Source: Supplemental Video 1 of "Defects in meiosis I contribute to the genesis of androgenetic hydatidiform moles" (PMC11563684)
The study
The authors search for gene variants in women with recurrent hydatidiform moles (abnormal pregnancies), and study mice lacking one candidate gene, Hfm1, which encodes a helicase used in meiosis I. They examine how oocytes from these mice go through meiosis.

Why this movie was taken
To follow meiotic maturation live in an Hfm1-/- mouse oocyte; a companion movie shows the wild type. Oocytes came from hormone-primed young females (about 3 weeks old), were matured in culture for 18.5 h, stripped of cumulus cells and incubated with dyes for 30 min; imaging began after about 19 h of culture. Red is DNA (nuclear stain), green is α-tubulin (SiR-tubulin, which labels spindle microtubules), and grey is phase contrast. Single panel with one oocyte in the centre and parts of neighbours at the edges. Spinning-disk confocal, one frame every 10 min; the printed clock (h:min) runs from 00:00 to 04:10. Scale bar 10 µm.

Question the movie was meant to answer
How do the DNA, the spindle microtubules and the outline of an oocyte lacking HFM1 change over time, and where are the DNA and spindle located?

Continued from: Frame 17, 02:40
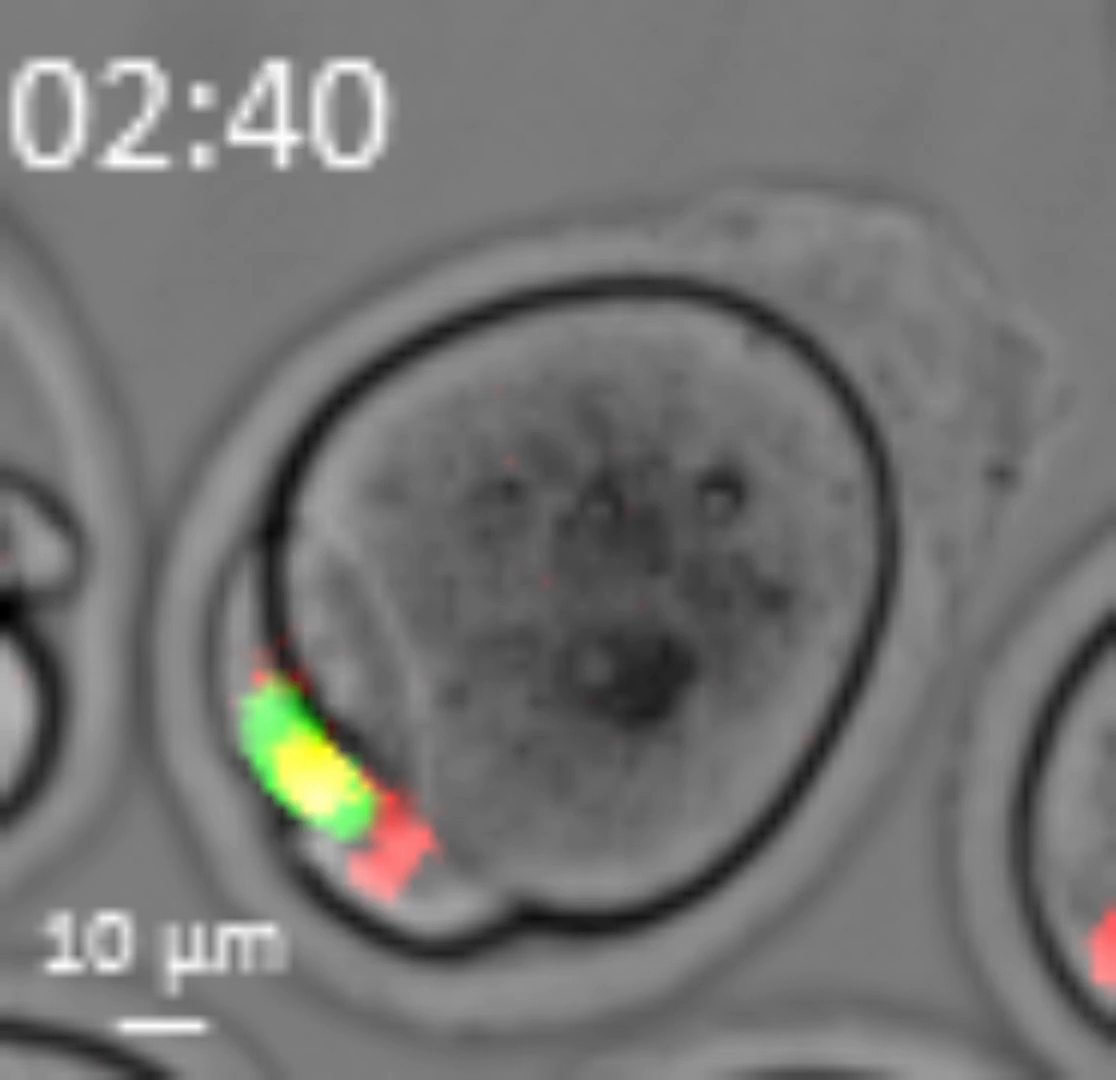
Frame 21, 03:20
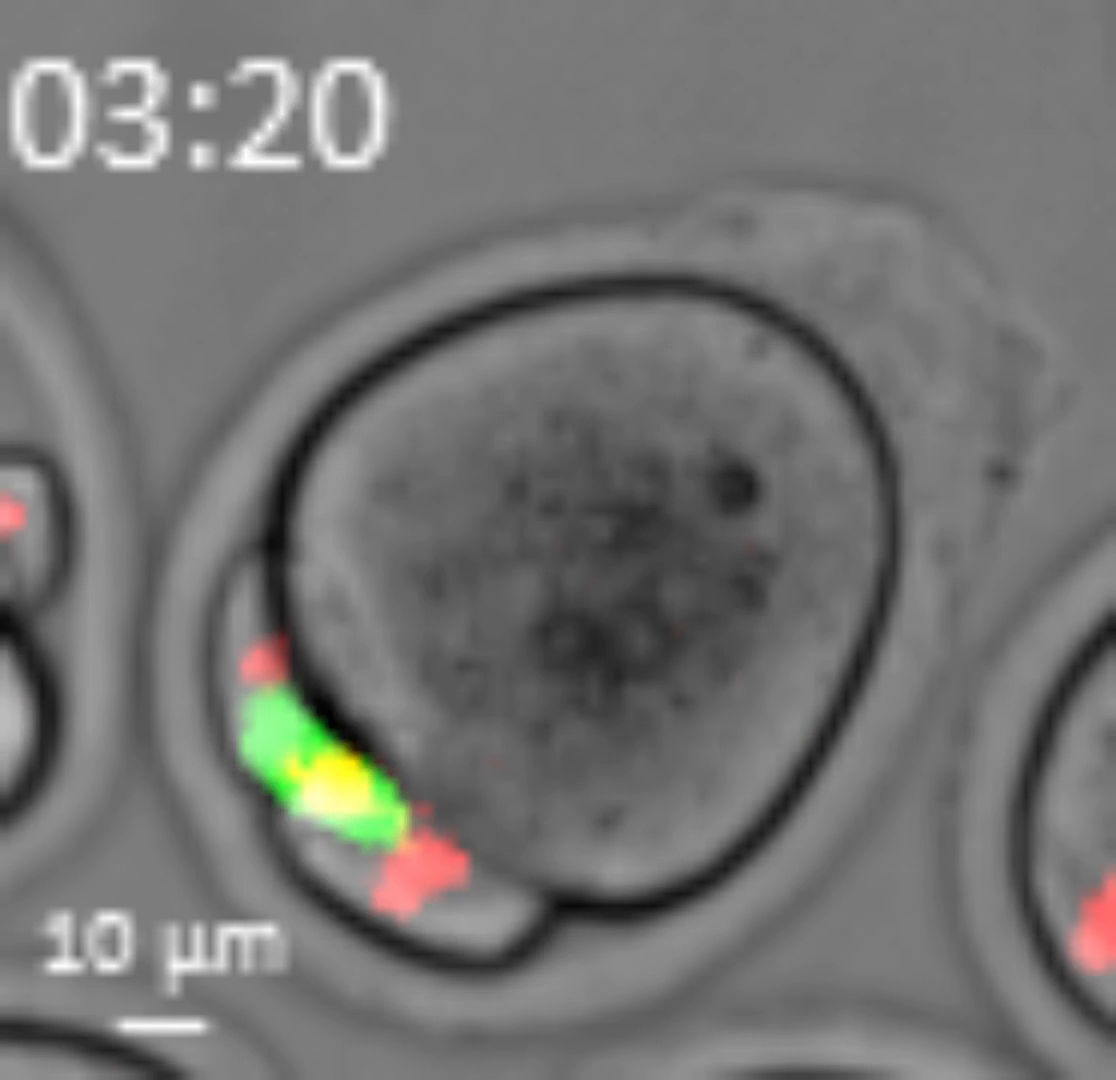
The oocyte is now cutting off the chromosome-bearing region more clearly. The notch relocated earlier persisted, then became a sharp cleft by 3:20, about 4 µm farther along the cortex. Sustained actomyosin constriction probably drives this. The spindle lies outside the egg's dark border, but that border fades before reaching the cleft, so abscission is not shown.

The chromosomes now form three groups: one over the middle of the spindle and one beyond each end. The specks at the far end gathered into a compact mass, while the opposite mass moved about 4 µm with the lobe. The end groups spread from roughly 25 to 30 µm apart, so my view that microtubules lay around one of only two sets needs correcting. This could be unequal anaphase with lagging chromosomes, or a plate with unpaired chromosomes at both poles; dye uptake or focus may have revealed the third group. No comparable DNA is visible in the main cytoplasm, strengthening the case that the egg is losing its chromosomes.

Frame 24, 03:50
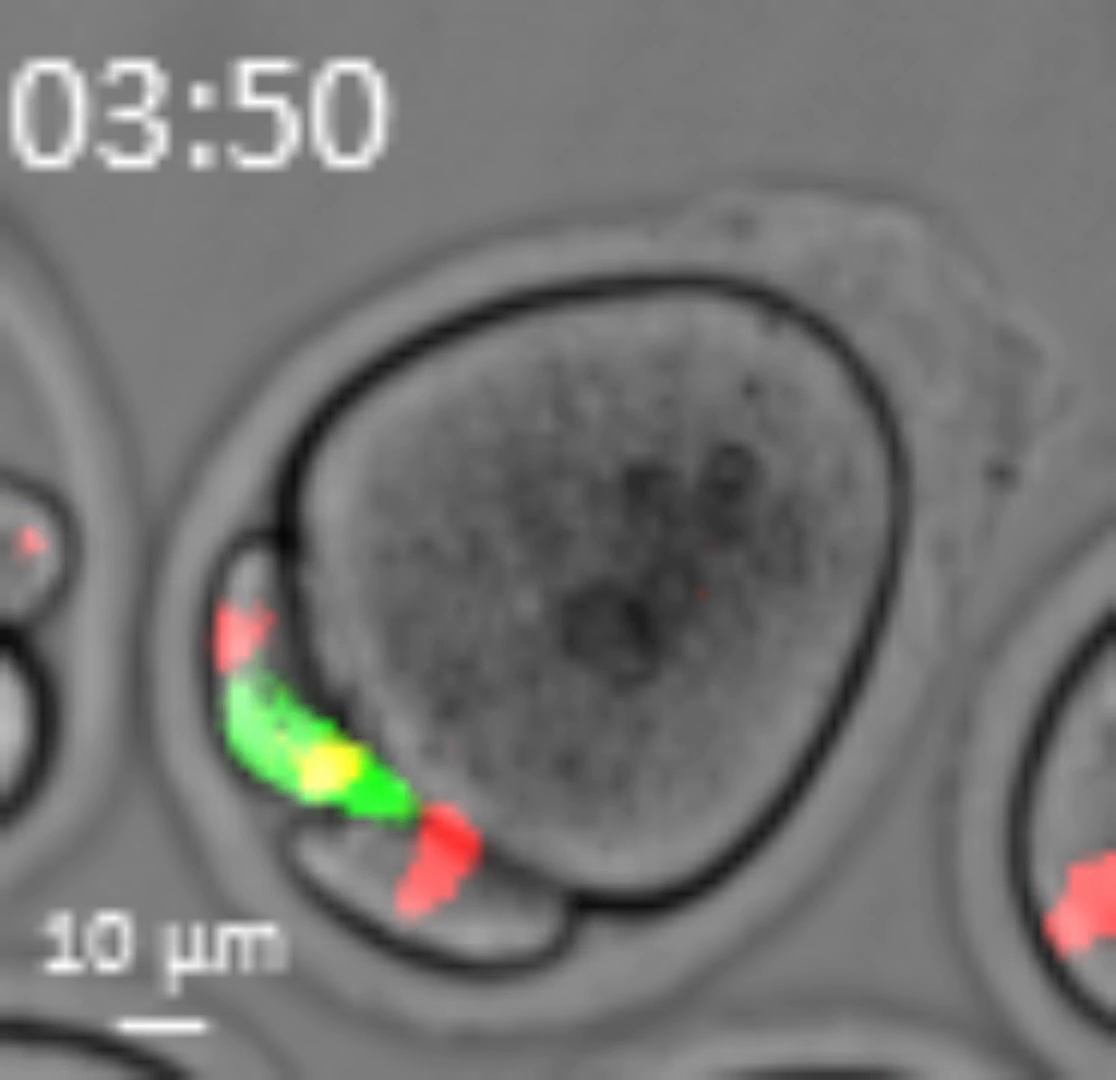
The oocyte's chromosome-bearing outgrowth now shows as two lobes, so my picture of one oversized polar body needs correcting. A slight dent beside the spindle at 3:20 became a distinct gap by 3:30 and persisted. A notch lay in about the same place between 1:40 and 2:30, so the two lobes may have existed earlier and only now be seen side-on. One lobe holds the spindle, the middle DNA and the far DNA group; the largest DNA mass overlies the other. A second actomyosin furrow or polar-body fragmentation could produce this, though overlapping lobes could mimic it.

Chromosomes are now leaving the middle of the spindle for its ends, which favours unequal anaphase over a static plate. The end DNA groups moved apart from about 30 to 35 µm. The middle DNA shrank from about 80 to 50 µm² while the two end groups together gained almost as much, so total visible DNA barely changed. Lagging chromosomes therefore probably moved poleward, more than leaving focus. Microtubules lie between the end groups, as in an anaphase midzone, and taper toward the largest mass near the new gap.

The largest mass has become a bar reaching the egg's faint border, so some of it could still be inside the egg. Abscission remains unproven, but no comparable DNA appears deeper in the cytoplasm.

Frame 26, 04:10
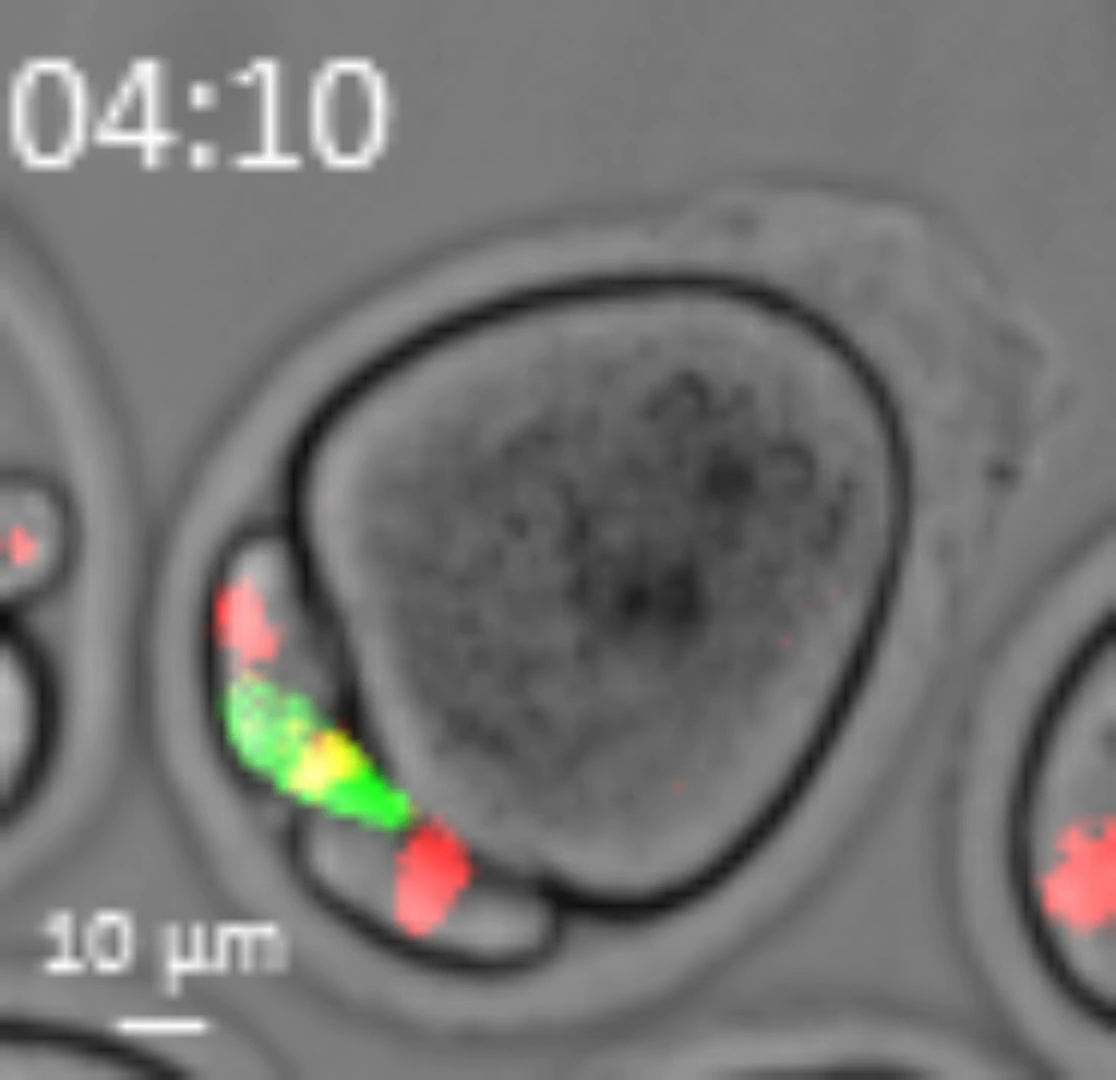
The oocyte is closing the boundary between its main cytoplasm and the chromosome-bearing lobes, while chromosome separation has nearly stopped. The egg's flank flattened and drew inward by a few micrometres beside the spindle, leaving a clearer dark border there. The cleft next to the largest DNA mass also looks a little deeper, probably through continued actomyosin constriction. That border remains faint at the largest mass, so abscission is still unproven.

The largest mass shifted about 2 µm into its lobe without changing much in size, slightly weakening my suggestion that part of it remains inside the egg. The end groups are about 36 µm apart, barely farther than before. The far group gained more DNA, while the middle DNA stays on the spindle at about 50 µm², consistent with lagging chromosomes from a failed anaphase.

By the movie's end, all substantial DNA and the spindle appear to lie in the two lobes. The visible DNA there covers about as much area as the single mass did at the start, roughly 170-190 µm², so no large part seems to have been left behind. The egg has probably expelled its chromosomes, as opposed to keeping one set, although DNA outside this plane cannot be excluded. Missing crossovers could explain the poor segregation, but one oocyte cannot show how HFM1 loss misplaced the division.

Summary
In meiosis I, an oocyte uses an off-centre spindle to send one chromosome set into a polar body and keep the other. This Hfm1-/- oocyte instead moved all its visible chromosomes toward the polar-body side. Its DNA began as one mass beneath the cortex (00:00). The cortex dented and the DNA moved about 10 µm inward at 00:40. Spindle microtubules became visible on the chromosomes by 01:00, probably because the dye had loaded and not because the spindle had just formed. An internal arc, probably the edge of an out-of-plane outgrowth, bordered the DNA by 01:20, and a lobe stood out at the cell edge by 01:40. Chromosomes began to part by 02:10, then paused while the cleft reappeared farther along the cortex (02:30-02:40). By 03:20, DNA lay on the spindle and beyond both ends; DNA then passed from the middle to the end groups, which reached about 36 µm apart, as in anaphase with lagging chromosomes. Two lobes were distinct from 03:30, and by 04:10 a dark border separated most of the spindle and DNA from the egg. Actomyosin probably drove the furrowing, but rolling of the outgrowth into profile could explain much of the change in outline, and abscission was not shown.

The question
The movie answers this partly. It shows location well: chromosomes begin inside the oocyte beneath the cortex (00:00), gain a visible spindle (01:00), and end with it in two lobes outside the main egg outline (03:20, 04:10). Little or no DNA is visible in the egg, and the DNA in the lobes covers about the area of the original mass, so the egg probably lost both chromosome sets. The wild-type companion differs clearly: its polar body is already out when it opens, and the egg keeps a DNA mass that later shows a spindle. Segregation here also looks abnormal, with DNA left on the spindle between the end groups (03:20-04:10). Out-of-plane DNA, the faint border beside the largest mass and unproven abscission leave uncertainty. One oocyte of each genotype cannot establish that HFM1 loss causes this or how often it occurs.

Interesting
1. The spindle lies roughly parallel to the egg border from 02:10, whereas most mouse meiosis I spindles enter anaphase with one pole toward the cortex [PMC6168559]. Failed orientation could place both chromosome sets near the cortex and lead to their loss. Tilt alone is not enough, because tilted spindles also occur in untreated oocytes there, giving either a normal small polar body or a near-equal division. Moderately sure of the geometry, less of the cause; three-dimensional imaging of spindle poles and actin in both genotypes would test it.

2. Two lobes form, each overlain by an end DNA group. In other mouse oocyte work, chromatin remodels the nearby cortex through Ran-GTP and drives protrusion [PMC3690527], and a meiosis II spindle makes two protrusions, of which one becomes the polar body [PMC6168559]. Each group here might drive its own lobe. This is tentative, since fragmentation could look similar; imaging myosin and membrane while perturbing Ran would help.

3. Furrowing seems to proceed while DNA remains on the spindle. This is notable because oocytes full of unpaired chromosomes for lack of MLH1 usually stay arrested by the spindle checkpoint, whereas a few unpaired chromosomes do not hold it [PMC3898714]. Perhaps enough pairs remain here, or the checkpoint was satisfied late. Low confidence; counting bivalents and tracking kinetochores, securin loss and RhoA activity together would test it.

